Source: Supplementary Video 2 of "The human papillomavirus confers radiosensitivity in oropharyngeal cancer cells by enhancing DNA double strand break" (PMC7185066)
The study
The authors compare human oropharyngeal squamous cell carcinoma lines with and without human papillomavirus (HPV), and cells given the HPV E6 oncoprotein, testing their response to gamma radiation in growth, survival, shape, movement and DNA damage.

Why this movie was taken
It follows living cells without labels on a HoloMonitor M4 digital holographic microscope. It is probably the HPV-positive line UPCI-SCC-099 after 10 Gy; the cell line and treatment are not printed, so this is not certain. Cells were irradiated in suspension, plated and left 4 h to attach. Single panel, tilted 3D view: colour and height show optical cell thickness, from black (0 µm) through yellow, red and magenta to white (36 µm). There is no fluorescent marker. Scale bar 200 µm. 97 frames; the methods give one image every 30 min for 48 h. No clock is printed.

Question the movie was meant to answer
Do the cells' shape, thickness, number and movement change over two days after radiation, and if so how?

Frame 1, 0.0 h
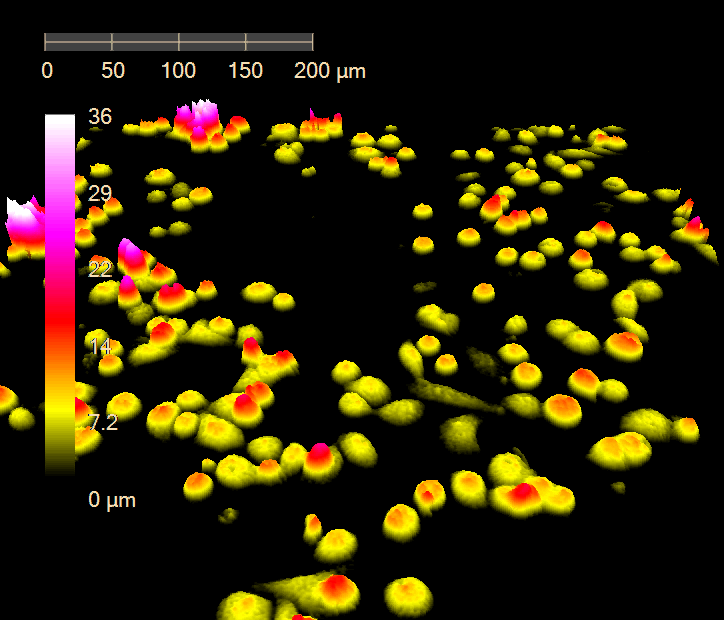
These are carcinoma cells of oropharyngeal epithelium, probably HPV-positive and irradiated with 10 Gy, about four hours after plating. Such cells normally bind the substrate through integrins, spread as actin pushes their edges outward, join neighbours through cadherin junctions and divide into islands. Radiation breaks their DNA, and ATM and ATR kinases respond by halting the cycle. In HPV-positive cancers E6 drives p53 degradation and E7 disables RB, which weakens the G1 checkpoint, so damaged cells tend to stall in G2 or enter mitosis with unrepaired breaks. The film asks whether they then flatten, enlarge, move, divide or die.

At present the population is still settling. Most cells are compact domes around 7–14 µm thick, so cortical tension still outweighs adhesion and spreading has barely begun. A few have gone further: one is drawn out into a thin spindle and others lie as low, dim sheets, so attachment is uneven from cell to cell. Many sit singly or in pairs, while others form small groups, perhaps left from incomplete dissociation. The tallest peaks probably mark piled or rounded cells, though phase errors can exaggerate height in clumps. Rounding here cannot yet be read as mitosis, death or radiation damage, because freshly plated cells look the same.

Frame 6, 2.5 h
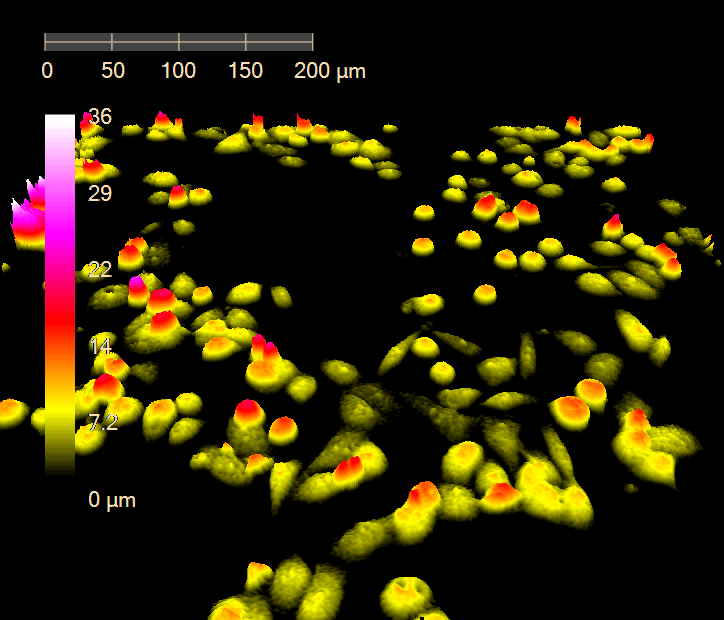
The carcinoma cells are now spreading and starting to migrate, though not in step. In the near half of the field many domes have become low ovals, triangles or spindles about 4–8 µm thick. Since volume should change little over 2.5 h, the lost height has mostly become contact area, probably as integrin adhesions mature and Rac- and Arp2/3-driven actin pushes the margins outward against cortical tension. Neighbours shift, meet and separate between half-hour images, so contacts are still loose and no stable islands have formed. The earlier thin spindle shortens and broadens by about 1.5 h, suggesting that elongation is a passing migratory shape.

Other cells stay round and nearly fixed in place; they may be slow to attach or damaged. The tall far cluster drops, which fits piled cells dispersing, although phase errors could contribute. I can follow no clear division. If these cells did receive 10 Gy, the dose has not blocked adhesion or motility, which do not depend directly on intact DNA.

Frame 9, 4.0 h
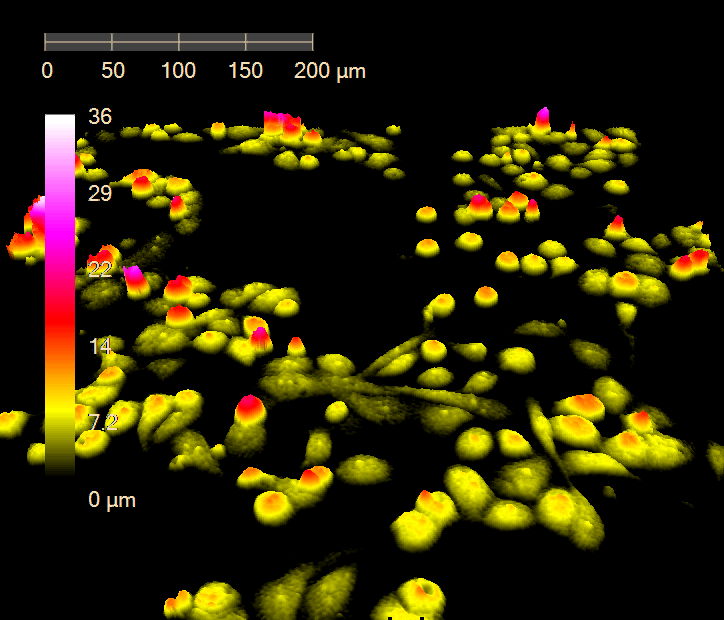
The motile carcinoma cells are polarising and pulling on one another, while a second group stays passive. In the centre, low cells about 4–6 µm thick lengthen until, by 3.5–4 h, they form a drawn-out band several cell lengths long, probably two or more cells overlapping end to end. Rac-driven protrusion at the front, with rear adhesions that release slowly, would stretch cells this way. A nearby spindle extends to a neighbour by 3.5 h; that neighbour is rounder by 4 h but still linked by a thin strand, so contacts are forming under tension.

Spreading is also reversible: several low cells become compact ovals again, as actomyosin pulls their margins in. Toward the near edge, a lumpy body resolves into two rounded cells by 3.5 h. Cytokinesis is possible, but it was already two-lobed at 2.5 h, so overlapping cells separating is as likely. Many round cells in the sparser far region have hardly moved, which now looks like weak attachment or low motility rather than a brief delay; damage remains unproven.

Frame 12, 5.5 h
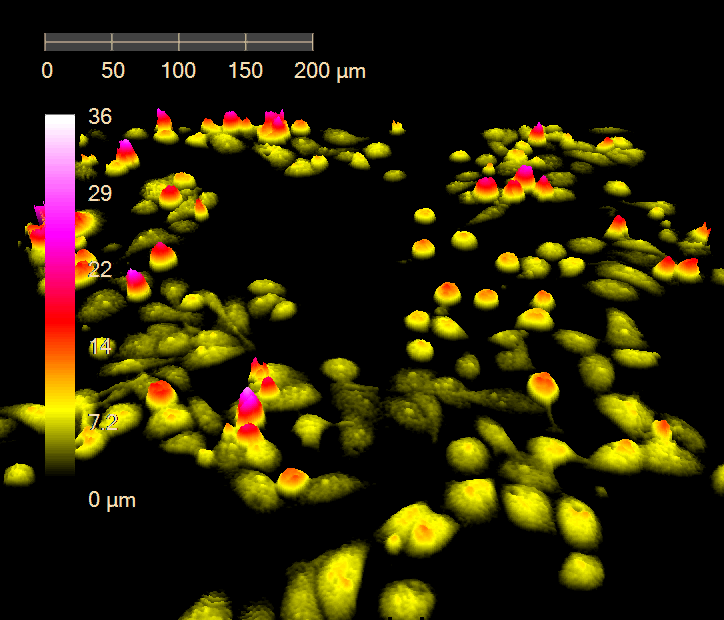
The linked carcinoma cells are relaxing into broader, flatter shapes. The central band thins, then breaks up by 5–5.5 h into separate, low cells about 3–5 µm thick, so it was probably several overlapping cells under temporary tension, as suspected. Groups beside it also flatten while staying in contact, but partners still change.

Other cells contract. Near the centre, a compact cell about 10–14 µm thick trails a thin tail at 5–5.5 h, consistent with actomyosin pulling the body in faster than its rear adhesions release. Several tall cells converge, with a peak above 20 µm by 5.5 h; crowding or stacking probably contributes, alongside possible phase error.

The two rounded cells toward the near edge partly merge in outline and spread together, with a small body beside them. This does not settle whether they were daughters, and I see no clear division. The far round cells remain almost fixed, strengthening the case for a persistently low-motility group.

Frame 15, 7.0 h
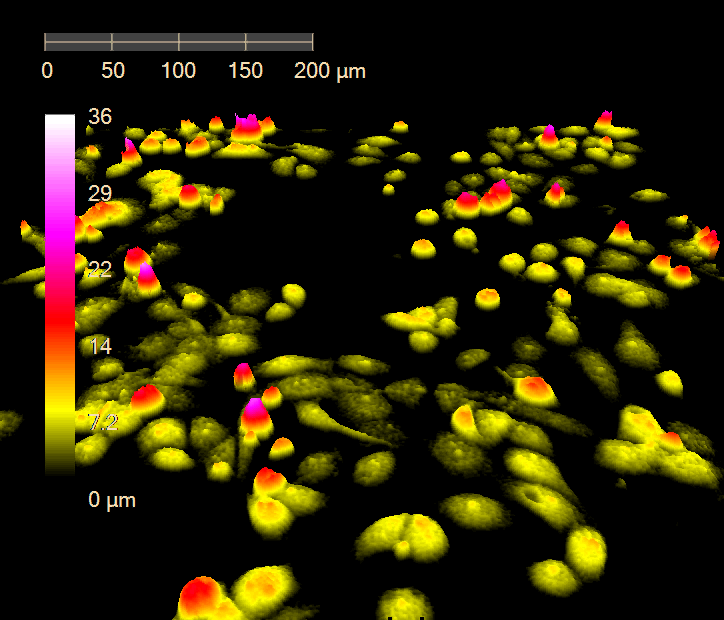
Some of the passive carcinoma cells are now starting to spread, so my "persistently low-motility group" was too strong: for part of it, the delay was temporary. Just beyond the central cells, one round cell flattens into a spindle by 6 h and joins its neighbours in a small group that holds to 7 h, probably as adhesions finally let actin extend the margin. Other round cells there stay put.

The compact cell with the tail appears to lose it between 6 and 6.5 h, fitting release of its rear adhesions. Another central cell stretches steadily, drawing out a long process as its body lowers.

The two-lobed pair toward the near edge keeps a clear cleft, so it is probably two touching cells; their origin remains unknown. At the nearest margin, a low cell appears to thicken to about 14–18 µm within an hour. That could be mitotic rounding, contraction or detachment; I see no division. One cluster peak collapses and returns, so its height is unreliable.

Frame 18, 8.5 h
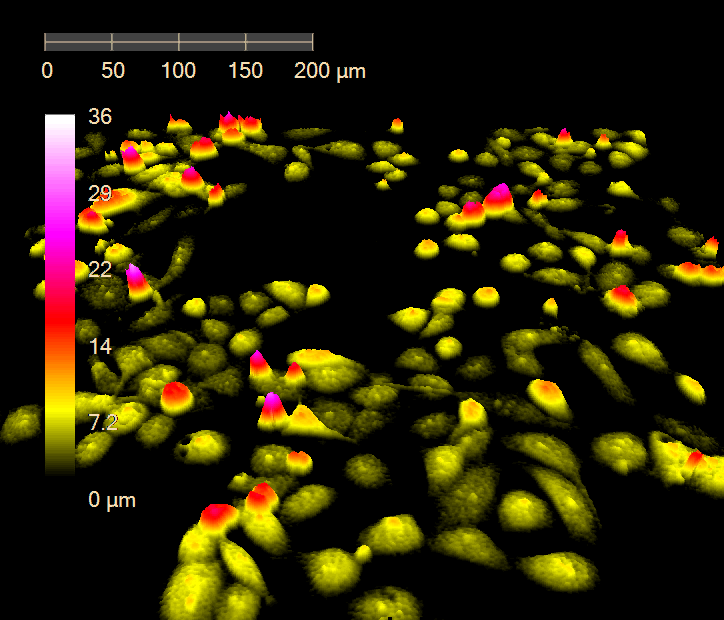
The carcinoma cells are breaking and remaking contacts as they migrate, rather than settling into islands. The two-lobed pair separates within half an hour, confirming two cells; the small body first bridges them, then stays beside one or the other as they move apart. It could be a fragment, a small cell or debris left after an earlier division, but is probably too large for a midbody alone.

In the centre, the cell with the long process shortens by 8.5 h as its body thickens to about 10–12 µm beside a tall neighbour. This fits actomyosin contraction drawing in a trailing process. The small group formed beyond the centre also breaks into compact domes by 8 h, then partly respreads, so its adhesion was reversible.

The thickened cell near the margin apparently shifts onto or against elongated neighbours and stays tall without dividing. That weakens ordinary mitotic rounding, although radiation-delayed mitosis remains possible.

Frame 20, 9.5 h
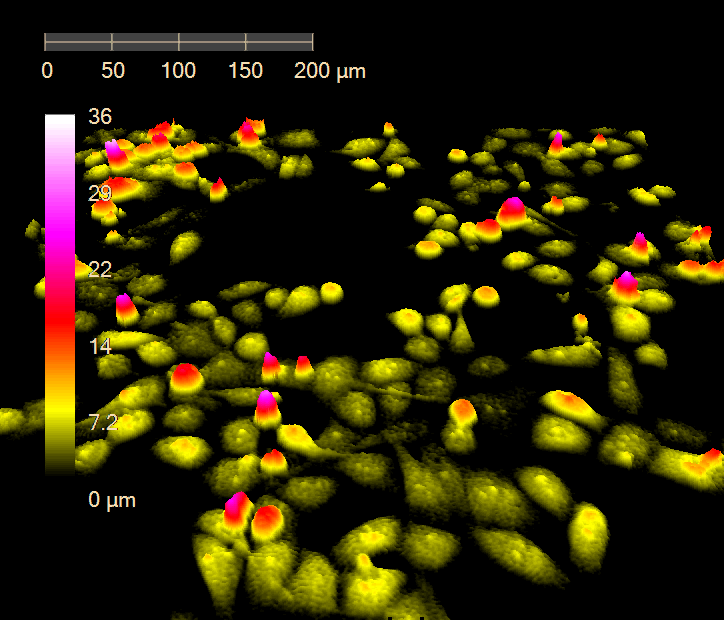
The carcinoma cells are sorting into two states: spread cells that keep crawling, and a minority that stay rounded while carried among them. In the centre, the cell that had contracted against its tall neighbour lowers and draws out a tapering tail again by 9–9.5 h, so its shortening was one stroke of a protrusion–contraction cycle. The thick oval cell beyond it, about 10 µm high, is gone by 9.5 h and low cells occupy its place, so it probably respread. Nearby, cells flatten into broad, touching sheets about 4–6 µm thick.

Toward the near edge, two tall cells come side by side by 9 h and remain so, above or against low neighbours. They were already separate at 8.5 h, so this is no division. Several narrow central peaks also persist for the whole hour without splitting. Weak attachment, mitotic delay or early death could each explain this, and phase error may exaggerate their height. The small body again lies between its two cells, so it probably adheres to both.

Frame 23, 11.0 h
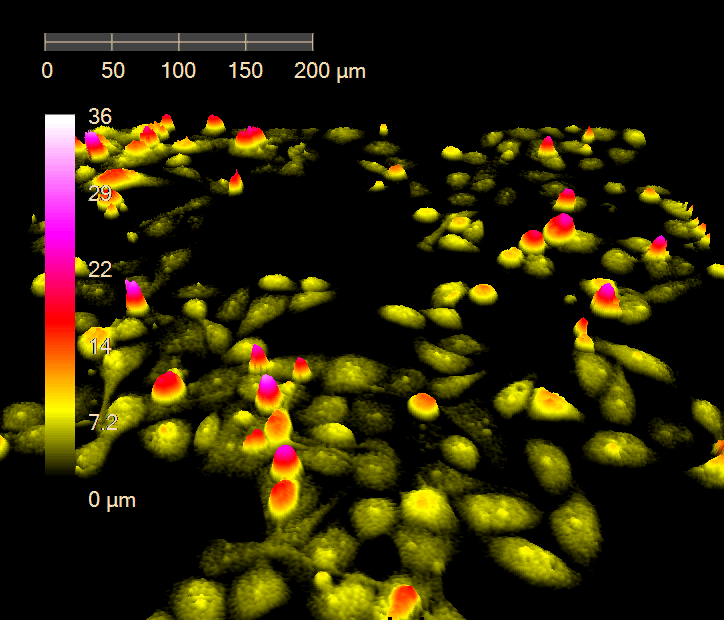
The spread carcinoma cells keep remodelling, while the rounded ones are displaced without resolving. More passive cells beyond the centre, compact domes at 9.5 h, lie as low ovals or spindles by 11 h, so delayed adhesion is still giving way to actin-driven spreading.

The central tailed cell stretches its tail through 10.5 h, then largely withdraws it as its body thickens to about 14 µm by 11 h. This repeats the contraction stroke, and brings it into a row of tall cells.

Toward the near edge, the two tall cells turn into line as low cells beneath them draw out and rearrange, so they are probably carried partly by their neighbours. The taller shows two peaks at 10–10.5 h but one dome by 11 h. Overlap or phase error fits best; failed cytokinesis is possible but unproven, and no separated daughters appear. Another central round cell loses its low neighbour and remains round, consistent with weak adhesion, mitotic delay or damage.

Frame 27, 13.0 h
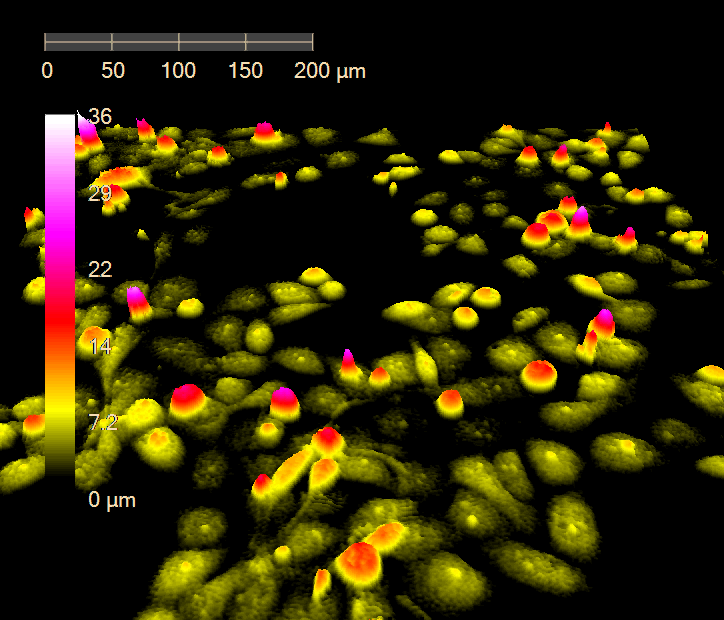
Some of the rounded carcinoma cells are now pulling on their surroundings, so I was wrong to treat the tall pair mainly as passengers. From 11.5 h a thick cell beside that pair stretches into a rod about 10–14 µm high between two taller bodies, while the lower member of the pair draws out and by 13 h trails a thin tail. This fits cells anchored at their ends while actomyosin contracts their bodies. The joined domes could be separate cells or parts of one.

Another cell, triangular and partly spread at 11 h, narrows by 12 h and becomes a smooth dome about 14 µm high by 12.5 h, then stays round. Mitotic rounding is possible, as is contraction or detachment; no daughters are visible. At the near edge, a large dome joins a smaller tall cell, but it appears from outside the field, so this is not evidence of division.

Low cells keep spreading and reshaping, and one thick central cell flattens and elongates.

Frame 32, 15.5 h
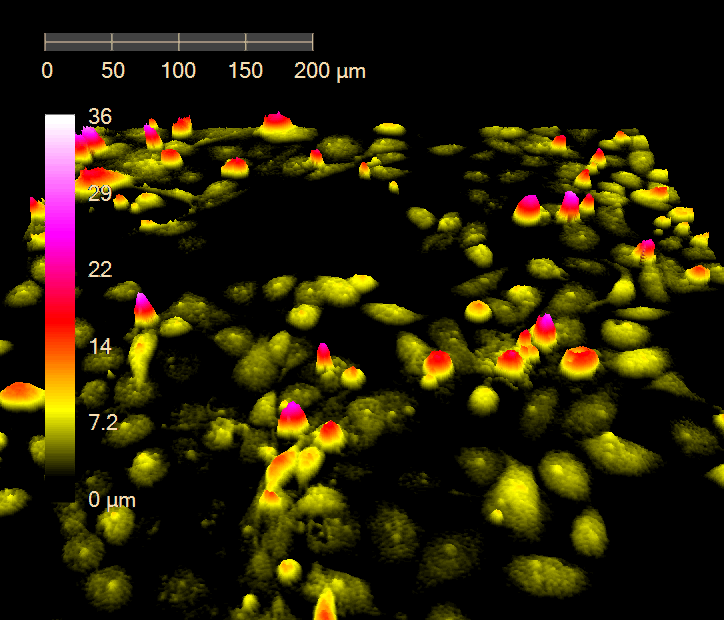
Some tall carcinoma cells are losing their height, but whether they respread or break down is open. The large near-edge dome and its partner lower from about 14 µm or more, form a two-lobed mound by 14.5 h, and by 15.5 h lie as a ragged patch with a central hollow. The optical volume visible there has roughly halved since 14 h, more than simple spreading should cost. Renewed adhesion with relaxing cortical tension could thin the margins below what the display shows, but lysis or blebbing death fits at least as well. Another tall dome in the near half drops to a lumpy mound within about an hour after 14 h, with the same uncertainty. Flat cells nearby also look fainter, so part of the loss may be one of detection.

Others go the opposite way. A central spindle, briefly fanned out beside a neighbour at 14 h, shortens and by 15.5 h appears as a dome about 14–16 µm high. Contraction, mitotic rounding or detachment would each explain it. The rod comes away from its upper dome by 14 h, so these were probably separate cells pulling on each other. Nearby, a tailed low cell withdraws its tail and broadens, so migration machinery still works.

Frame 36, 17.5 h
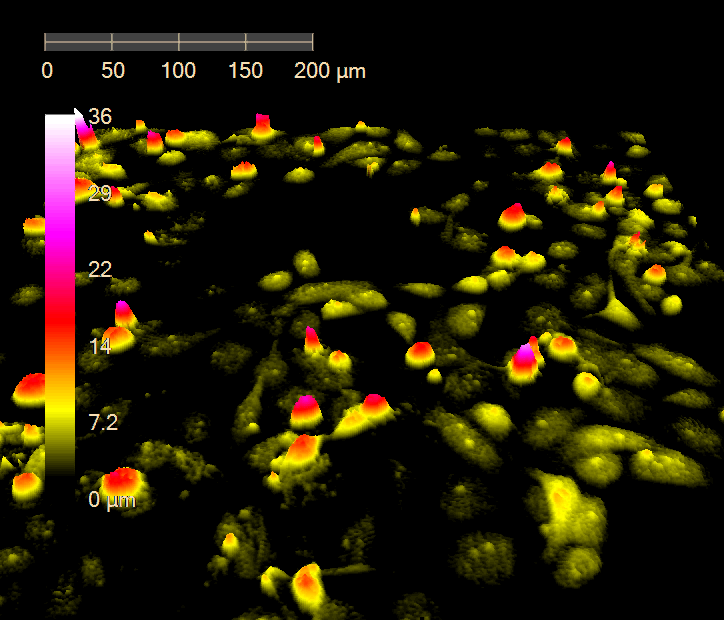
The carcinoma cells are still cycling between adhesion and contraction, and pulling works both ways. In the centre, a low cell stretches by 16.5–17 h into a taut bridge between two tall cells. By 17.5 h its body has shortened and thickened against one of them, leaving only a thin link to the other. This fits actomyosin drawing it toward the firmer attachment.

Toward the near edge, a low dome thickens to about 14–18 µm within an hour and stays round. Its compact outline fits mitotic rounding, perhaps slowed by unrepaired DNA, but contraction or weakening adhesion is possible, and no daughters appear. Many flat cells around it fade to granular patches, and visible cell cover falls from about 38% to 31% of the field in two hours. They have probably become too thin to display, or the phase baseline is drifting; loss of cells cannot be excluded.

Meanwhile, a very flat central cell polarises from a triangle into a spindle. In the tall cluster, one dome seems to lower and move off as another rises above 22 µm, probably crowding plus phase error. A small body separates from a persistently round cell; it could be a shed fragment or a tiny cell, and does not prove apoptosis.

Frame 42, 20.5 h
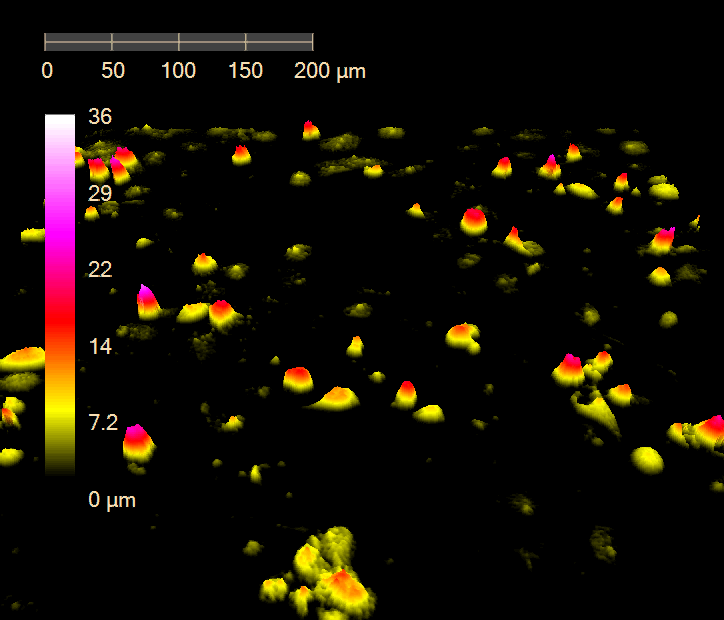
The spread carcinoma cells have probably not died en masse; they have mostly become undetectable. Up to 19 h they lie as broad sheets about 3–6 µm thick, some with small central bumps that may be nuclei or nucleoli. Visible cover then halves by 19.5 h, from about 34% to 17% of the field, and is about 12% by 20 h. The flat cells fade in every part of the field without first rounding or retracting, while compact domes stay in place but measure about 2 µm lower. The display shows nothing thinner than about 2.7 µm, and taking 2 µm off every cell at 19 h would leave about 12% cover, as seen. A shifted phase baseline therefore explains the loss best. Synchronous thinning or detachment cannot be excluded, but radiation-damaged cells usually die asynchronously. Cell loss cannot be counted here.

Before the fading, the central bridge cell finishes contracting: by 18.5 h it is a compact mound beside its tall neighbour, consistent with actomyosin pulling it in. A thin strand still links it to the other cell at 19.5 h, but its later disappearance may be the same artefact.

Several domes stay rounded throughout without visible division, favouring prolonged arrest, weak adhesion or damage over normal mitosis. By 20.5 h a lumpy cluster lies at the near edge; crowding, blebbing or incoming cells could explain it.

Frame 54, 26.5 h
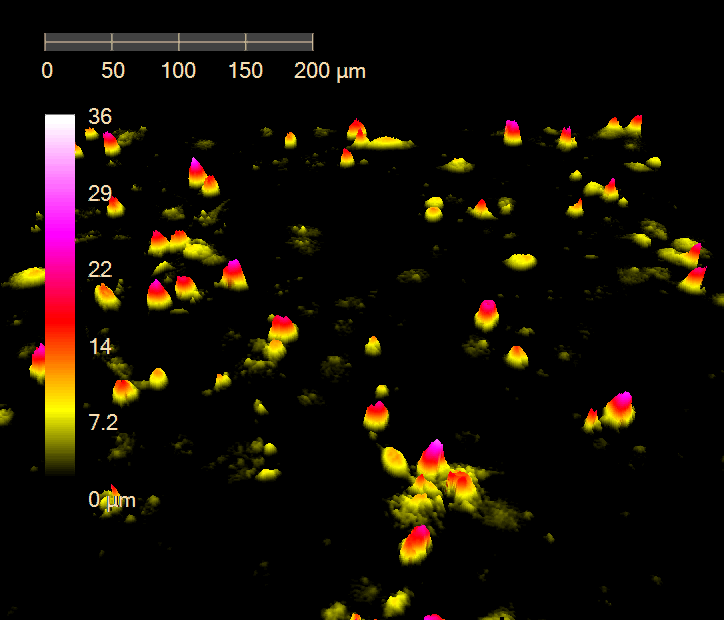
The carcinoma cells are still migrating and pulling together, and some tall ones change abruptly. At the near side, a dome above 20 µm stays compact through 25.5 h, then within half an hour is measured as only a low, ragged mound. It keeps its position. Lysis or blebbing death after prolonged arrest would fit, but so would a failure of the phase measurement on a very tall cell, so death is not shown.

Elsewhere contractility persists. One dome leaves the near-edge lumpy cluster by 21.5 h and joins domes converging from the centre by 24.5 h, so at least part of that cluster was living. Two of the joined cells then appear to slump into a rough-surfaced sheet, from either renewed spreading or damage.

Farther back, a dome still single at 23 h has a similar partner by 23.5 h, and the two stay adjacent. Division is possible, but each is about as large as the single dome was and both grow taller by 24.5–25 h instead of flattening, so a low neighbour rounding up beside it is at least as likely. Faint broad cells, some with central bumps, intermittently reappear, supporting a detection problem behind the earlier fading.

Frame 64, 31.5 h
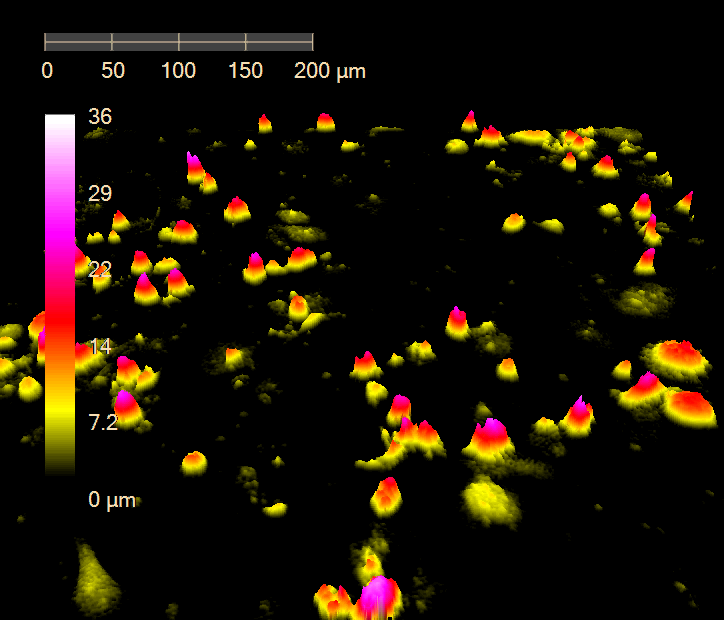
Carcinoma cells can still apparently divide, and two likely divisions occur close together. In the near half, a barely detectable flat cell rises into a broad disc about 10 µm high by 28.5 h, is two-lobed and about 13 µm high at 29 h, and becomes two similar bodies by 29.5 h. One then flattens and is almost undetectable by 31 h; the other stays a dome. This fits mitotic rounding and cytokinesis, with unequal respreading, and shows that some of the faded flat cells were alive. Behind the central domes, an isolated low oval cell rounds up to about 13 µm by 29 h, elongates by 29.5 h, and by 30 h two smaller bodies lie side by side, then move apart. If these cells were irradiated, they passed or escaped the G2 checkpoint, but chromosome damage remains unknown.

Nearer, a broad flat cell thickens to 8–10 µm by 30.5 h and becomes a dome above 20 µm by 31.5 h. Mitotic rounding and actomyosin contraction both fit.

At the field's side, very broad bodies about 14 µm thick appear: one enters from outside, another thickens in place from a faint sheet after 30.5 h. Growth without division during arrest could enlarge them, but they may be joined cells; the transient central hollow may be a phase error.

The slumped central pair thickens again by 27 h, so that slump was not terminal. The ragged near-side mound is a tall dome at 27 h, ragged again to 28.5 h and tall from 29 h, so its collapse was probably a phase failure in a surviving cell.

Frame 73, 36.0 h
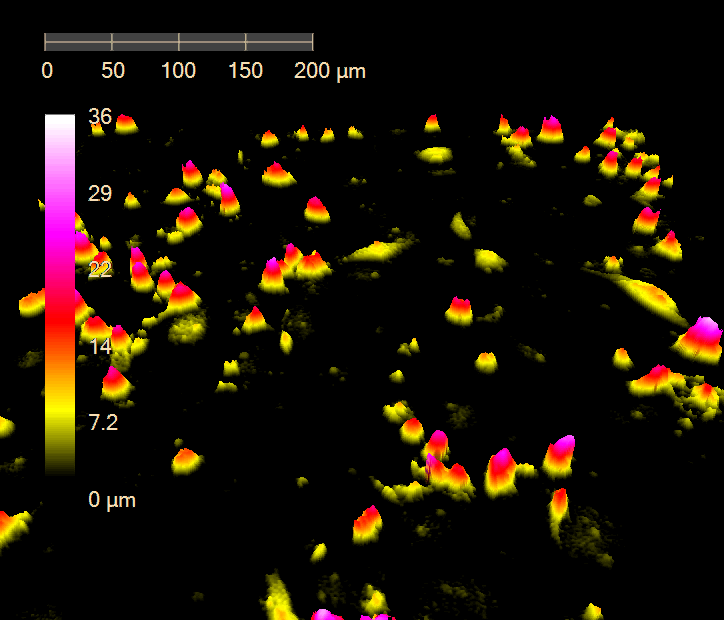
The broad carcinoma cells now behave as contractile single cells. At the field's side, the upper broad body rises within half an hour to above 22 µm, then to about 30 µm by 33 h. It still has no visible daughters at 36 h, so it is probably one enlarged cell, with contraction or delayed mitosis possible. Beside it, a flat cell thickens and polarises into a long spindle that holds for hours. The lower body stays smooth to 35 h, is rough by 35.5 h, and by 36 h only a low, ragged mound is measured there. Blebbing death, perhaps from mitotic failure, would fit. A phase failure like the one at the near-side dome, or departure past the field edge, would look the same.

The tall dome seen at 31.5 h also stays undivided for 4.5 h, arguing against normal mitosis. Its flat neighbour compacts by 33 h and migrates away, later drawing out a tail.

The putative daughters farther back flatten separately by 36 h, which supports completed division and continued viability.

